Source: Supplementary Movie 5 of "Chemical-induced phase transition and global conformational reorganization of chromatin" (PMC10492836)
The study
The authors treat cells, isolated chromatin and purified proteins with small chemicals, including the anticancer drug adriamycin (doxorubicin), and use super-resolution imaging, sequencing and in vitro assays to ask how these affect the physical state of chromatin.

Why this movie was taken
It is a photobleaching (FRAP) test in vitro, with no cells. Adriamycin was mixed with the linker histone H1 fused to CFP, and aggregates containing both were imaged. Red is adriamycin's own fluorescence; the H1-CFP signal is not evident in the frames supplied. According to the methods, about 4 µm² was bleached with a 514 nm laser at full power and then followed at 1% power on a Zeiss LSM 980 Airyscan2. The white circle probably marks the bleached area and the boxed inset probably enlarges it, but neither is labelled. The printed clock runs from 00:00 to 09:51, probably min:s (the methods mention 20 min of observation). It is not stated whether the first frame precedes the bleach. No scale bar is visible.

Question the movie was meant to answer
Does adriamycin fluorescence in the bleached area change over time after bleaching, and if so, how fast and how much?

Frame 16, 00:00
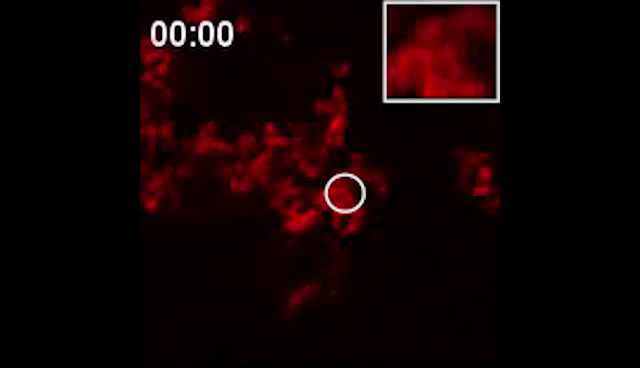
Adriamycin and the linker histone H1 have come together, without cells, into irregular, branching clusters. In chromatin, H1 binds where DNA enters and leaves the nucleosome, and its long, disordered, lysine-rich tail neutralises linker DNA and helps compact the fibre. Adriamycin is a flat, fluorescent anthracycline with a positively charged amino sugar; it is best known for intercalating into DNA and poisoning topoisomerase II. Both partners are cationic, so simple charge attraction is unlikely to hold them together; drug stacking, hydrophobic contacts or bridging anions are my guesses.

The drug is concentrated in lumpy, connected clumps, with little signal in the surrounding solution. Liquid droplets would tend to fuse and round up, so this shape suggests a gel-like or solid material, though clustered small droplets could look similar. H1-CFP is not evident here, so the frame itself shows only where the drug is.

The bleach will ask whether drug molecules move. Refilling would mean exchange with neighbouring aggregate or solution, while lasting darkness would mean tightly held drug. Adriamycin in the circled patch, at the edge of a clump, still fluoresces about as strongly as much of the neighbouring material, so this is probably the pre-bleach state.

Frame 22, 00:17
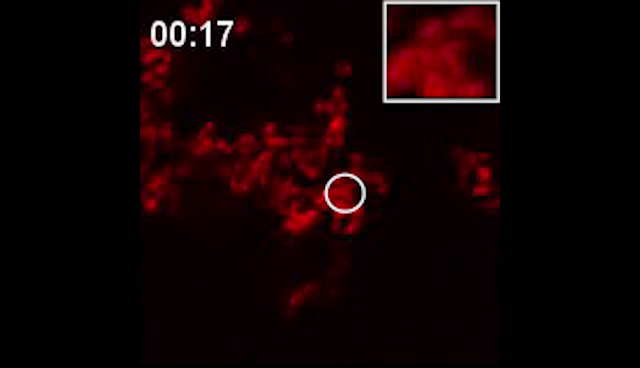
The adriamycin–H1 aggregate holds steady over these 17 seconds. Its branches and lumps keep their positions and outlines, with no fusion or rounding, and the drug stays concentrated in the same places. This fits the gel-like or solid material suggested earlier, but only weakly: a viscous liquid could also look still for so short a time, and the aggregate may be resting on the glass. A steady shape also says little about the molecules, because drug could be exchanging within a fixed scaffold without changing the picture.

Adriamycin in the circled patch still fluoresces much like its surroundings, with no clear loss, so there is no recovery to measure yet. These are probably still pre-bleach images, although a bleach before the first frame that was weak or had already refilled cannot be excluded. If they are pre-bleach, they provide a useful baseline: routine imaging causes little obvious fading of the drug over this interval.

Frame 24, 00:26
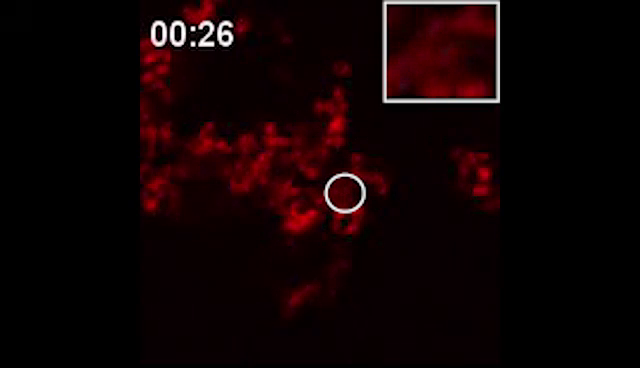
The bleach has now happened: between 00:17 and 00:26 the adriamycin in the circled patch lost much of its fluorescence, while drug in more distant clumps stayed about as bright as before. This confirms that the earlier frames were pre-bleach. The laser pulse has probably destroyed the anthracycline's light-absorbing rings in place, so a dark patch need not be an empty one: spent drug and H1 may still occupy it. The surrounding branches keep their positions, so the aggregate did not visibly collapse or move away.

A weak, fairly even signal remains in the patch. It could come from incomplete bleaching, out-of-focus drug, or intact molecules that entered within those few seconds; one frame cannot separate these. Material just beside the circle also looks somewhat dimmer, which could reflect spread of the laser light or bleached drug exchanging outward. This residual level is the starting point for judging recovery.

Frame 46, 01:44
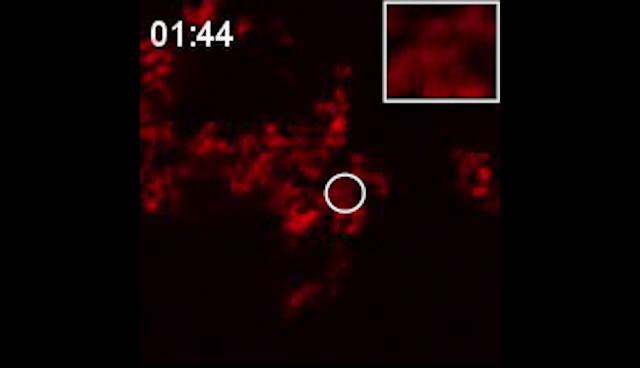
Intact adriamycin has begun to return to the bleached patch, slowly. Over the 78 seconds since 00:26 the patch regains roughly a fifth of the brightness it lost, well above the scatter between frames. The unbleached branches meanwhile fade slightly, so general brightening cannot explain the gain. The aggregate has slipped by less than 0.1 µm, so little fresh material has been carried into the circle.

A free molecule this small would cross a patch about 2 µm wide in well under a second. The slow return therefore suggests that the drug binds, lets go and rebinds many times, or squeezes through a dense matrix; scarce intact drug in solution could also set the pace. It may come from neighbouring aggregate, from solution or from material above and below the imaged plane. Bleached drug recovering from a temporary dark state is another possibility.

Most of the loss still remains. The branches keep their shape, so the scaffold looks gel-like or solid even while the drug inside it exchanges.

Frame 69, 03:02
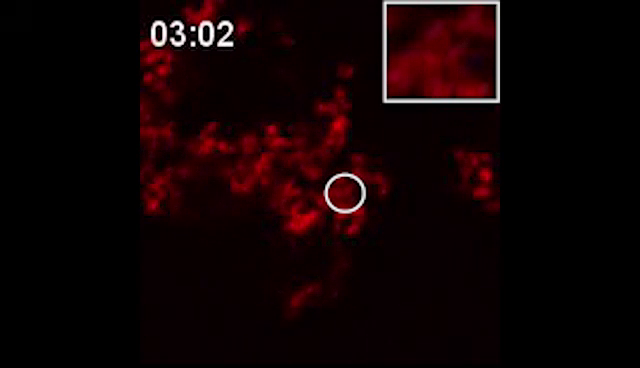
Adriamycin keeps returning, and by 03:02 the bleached patch has regained about a third of its lost brightness. The circled area is still dimmer than the brightest clumps beside it, which fade by only a few per cent over the same time, so the gain belongs to the patch.

The signal rises across the whole patch at a similar pace, with no bright front creeping in from one edge. That favours drug reaching many sites at once, perhaps through solution-filled pores or from above and below the imaged plane, over slow passage from one neighbouring clump to the next. The patch is only a few resolvable spots wide, so a shallow front could escape notice.

Drug also reappears with much the same lumpy pattern it had before the pulse. Its binding matrix therefore probably survived and is being reloaded, although the surviving unbleached drug would show the same pattern.

The branches neither fuse nor round up. H1's own mobility remains untested here.

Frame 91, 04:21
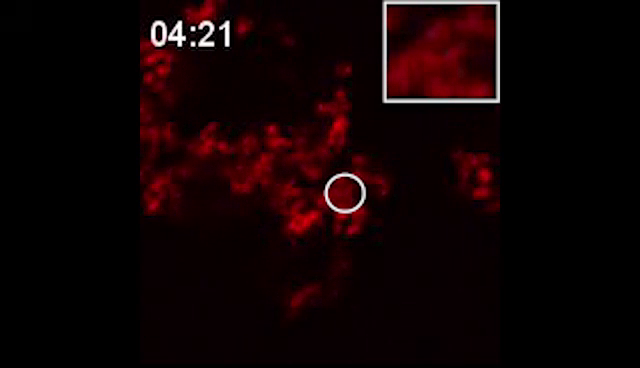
Adriamycin still enters the bleached patch, but more slowly: almost four minutes after the pulse about two fifths of the loss has returned. The gain since 03:02 is roughly half that of the preceding 80 seconds. The circled area remains dimmer than the adjoining clumps.

A slowing rise is what exchange produces as intact drug approaches its former level or as the readily exchanged sites fill up. The curve cannot yet tell whether everything will exchange, or whether a mobile share is nearing its limit while the rest stays tightly held. Spent drug lingering in its sites, or crosslinking of H1 by the pulse, could create such a held share.

The unbleached branches neither fuse nor round up. Drug mobility and scaffold stability can coexist: small molecules may hop between binding sites in a framework that itself hardly flows. The unchanged shape is thus consistent with a gel or solid, but not with drug locked permanently in place.

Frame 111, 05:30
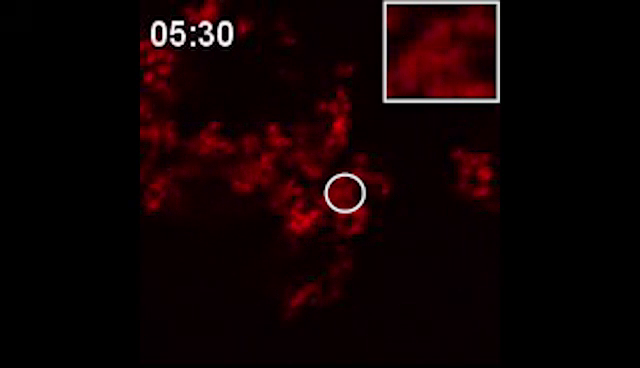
Adriamycin continues to creep back, and about five minutes after the pulse the bleached patch has regained a little under half of its loss. The gain since 04:21 is small, so exchange is now much slower than in the first two minutes. The unbleached branches have faded by about 5%, so the patch brightens against a gently falling background.

The aggregate has by now slipped almost 0.2 µm relative to the fixed circle. Following the material itself gives the lower and safer estimate of recovery, because the slip carries some less-bleached drug under the circle.

Material just outside the circle, dimmed by about 15% at the pulse, has not grown steadily dimmer as spent drug could make it if much were moving outward. Spread of the laser light remains the likelier cause of that halo, although spent drug diluted into a large aggregate would be hard to see. The scaffold keeps its branched form, still consistent with a gel or solid.

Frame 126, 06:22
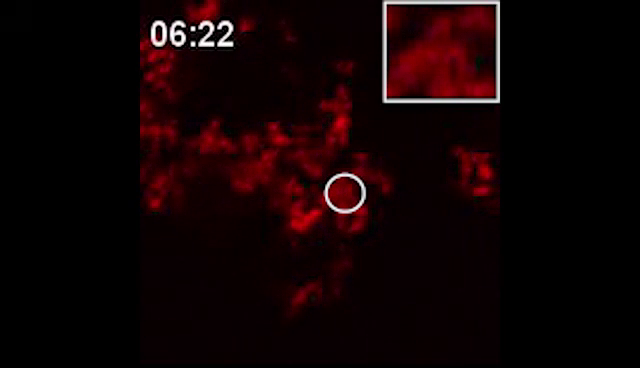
Adriamycin has regained about half of its lost brightness in the bleached patch, six minutes after the pulse. The circled area looks clearly brighter than at 05:30, but part of that step comes from the aggregate sliding about another 0.1 µm beneath the fixed circle. Followed with the material, the rise is modest.

Drug could return as free molecules or riding on H1 that moves with it. In fibroblast nuclei the fast-exchanging majority of most H1 subtypes has half-times of roughly 16–26 seconds (PMC4810752), quicker than the return seen here. H1 carrying drug at that pace would probably have refilled the patch sooner. That comparison is loose, because in nuclei H1 sits on nucleosomes rather than in an adriamycin aggregate, and H1 swapping without its drug would be invisible. The movie therefore shows exchange of drug and leaves H1's movement open.

The branches move together and hold their arrangement, consistent with a gel or solid scaffold.

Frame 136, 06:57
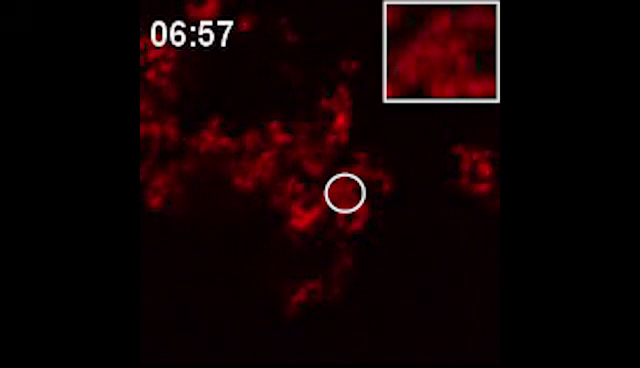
The bleached patch holds about half of its lost adriamycin signal, with no clear further gain over these 35 seconds. The aggregate slides by about another 0.1 µm, so small differences inside the fixed circle say little at this point.

The rise since the pulse, quick at first and then slow, would fit two populations of drug. Theory for networked condensates predicts this when a mobile share swaps quickly through the pores while molecules attached to the network exchange only as they detach (PMC13645380). A single slow process slowed further by spent drug in the sites could look similar.

The smaller, separate clump neither shrinks nor loses drug progressively while larger ones grow, as could happen if material were dissolving from small bodies and joining large ones. Balanced exchange would leave it looking constant. Its fine shape does look different from 05:30, most likely because a different depth is now in focus. The scaffold otherwise keeps its branched form.

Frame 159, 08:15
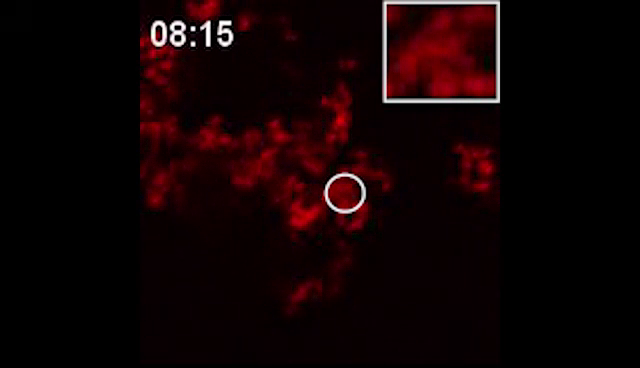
Adriamycin recovery has levelled off: almost eight minutes after the pulse the bleached patch still holds roughly half, at most about three fifths, of the brightness it lost, with no net gain since 06:57. A mobile share of the drug has apparently exchanged, while the rest returns much more slowly or not at all.

Half of this partial recovery had taken place within about two minutes of the pulse. If diffusion set the pace over a patch roughly 2 µm wide, the apparent mobility would be near 0.002 µm² per second, around a hundred thousand times slower than a small molecule in water. Binding and rebinding would give the same slow curve, so this is an effective figure.

The missing share could be tightly stacked drug, spent molecules blocking sites, or H1 crosslinked by the pulse. One caution is that closely stacked anthracyclines can quench each other in other settings, so drug entering dense stacks might add little light. The scaffold again keeps its branched shape.

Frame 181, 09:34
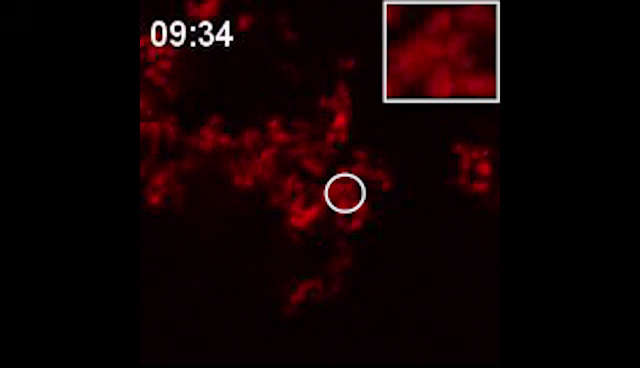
Adriamycin in the bleached patch stays on its plateau: about nine minutes after the pulse it has regained between half and three fifths of its loss, with no resolvable change since 08:15. The rapidly exchanging drug has therefore probably equilibrated, and what is still missing either moves over much longer times or is held permanently.

The branches keep their arrangement, so the combination persists: a scaffold that neither flows nor rounds up, holding drug of which a good part can move. A porous gel whose small-molecule guests hop between sites would behave like this, more so than a freely flowing liquid or a crystal.

In cells, doxorubicin lowers H1's binding to DNA (PMC9110345). If similar aggregates formed in a nucleus, they might help draw H1 away from the linker DNA it normally compacts. That is a guess: this movie contains no chromatin, and H1's own mobility would need bleaching of the CFP.

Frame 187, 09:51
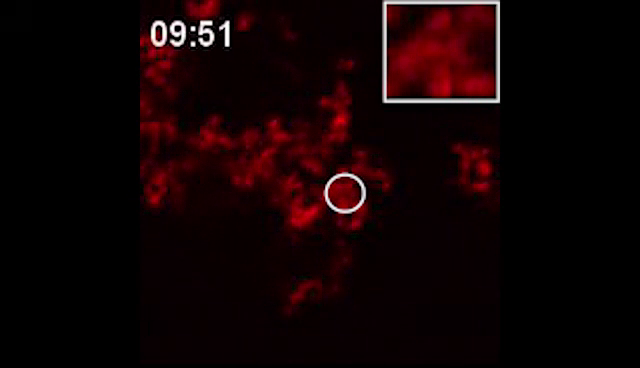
The adriamycin–H1 aggregate hardly changes over these last 17 seconds, and the movie ends with the drug signal in the bleached patch partly restored. Nearly nine and a half minutes after the pulse, the patch has regained a little over half, perhaps up to two thirds, of its loss; the slight rise at the very end is about as large as the scatter between frames. The circled area as drawn looks fuller still, close to its brightness before the pulse, but the aggregate has moved some 0.3 µm beneath it.

Adriamycin therefore exchanges, though far more slowly than free drug: about half of the visible return came within two minutes, most within six, and then it nearly stopped. A mobile population alongside a tightly held one is the simplest reading, though sites blocked by spent drug could also explain the shortfall.

Only the drug's distribution is seen, so the still outline suggests a stable scaffold, but H1's own movement remains unknown.

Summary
Adriamycin, a flat, cationic, fluorescent drug, gathers with linker histone H1 into branching, lumpy aggregates without cells or DNA visible in the movie. From 00:00 to 00:17 the drug is strongly concentrated in them. Between 00:17 and 00:26 the laser removes nearly half of the displayed brightness in the circled patch, while distant clumps stay bright. Recovery then requires intact drug to arrive from solution or neighbouring aggregate, unless some bleached drug recovers by itself.

The patch is darkest at 00:26 and brightens from then on, quickly at first and then more slowly, while unbleached branches fade by about 5%. Recovery is spread across the patch, without a visible front moving in from one side. It nearly levels off after about 06:22. Branches neither fuse nor round up, which fits a gel-like or solid scaffold through which part of the drug can move. H1 itself was not seen.

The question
Largely answered: yes, adriamycin fluorescence returns, slowly and partially. Following the material as it drifts, about a fifth of the loss is regained by 01:44, a third by 03:02, two fifths by 04:21, half by about 06:22, and 55–65% by 09:51. Half of this partial recovery takes roughly two minutes after the pulse, with estimates from about 1.5 to 4 minutes. The fixed circle shows nearly 90% recovery, but the aggregate slips about 0.3 µm beneath it, so that figure is too high. A mobile share plus a tightly held share fits best; drug exchange is the likeliest cause, but dark-state recovery and a change of focus could contribute. In a companion movie of living nuclei, bleached drug foci also brighten again within minutes. These values come from displayed brightness in a compressed video; on a linear scale the fractions could be about a tenth of the loss lower.

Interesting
1. Some clumps look hollow, with drug around a darker core: beside the patch at 00:00, and in the separate clump, most clearly from about 06:22 to 09:51. Drug may coat an H1-rich core, or small particles may be packed around solution. Confidence is low, given resolution, compression and a likely focus change. Imaging H1-CFP and drug together in three dimensions would test this.

2. Material within about half a micrometre outside the circle dims by about 15% at the pulse and does not grow steadily dimmer. Stray laser light is likeliest, because the halo is already there in the first image after the pulse; outward exchange of bleached drug is possible. Confidence is moderate. Bleaching fixed aggregates and measuring the spread of darkness immediately afterwards would separate these.

3. The connected branches shift together by about 0.3 µm, mostly after 05:30, while keeping their arrangement. The separate clump shares only part of this movement, so stage drift alone may not explain it; settling of a loosely attached network or a focus change are guesses. I am fairly sure of the shared shift, less of the difference. Fiducial beads would detect drift, and pulling with a micropipette or optical trap would test elasticity.

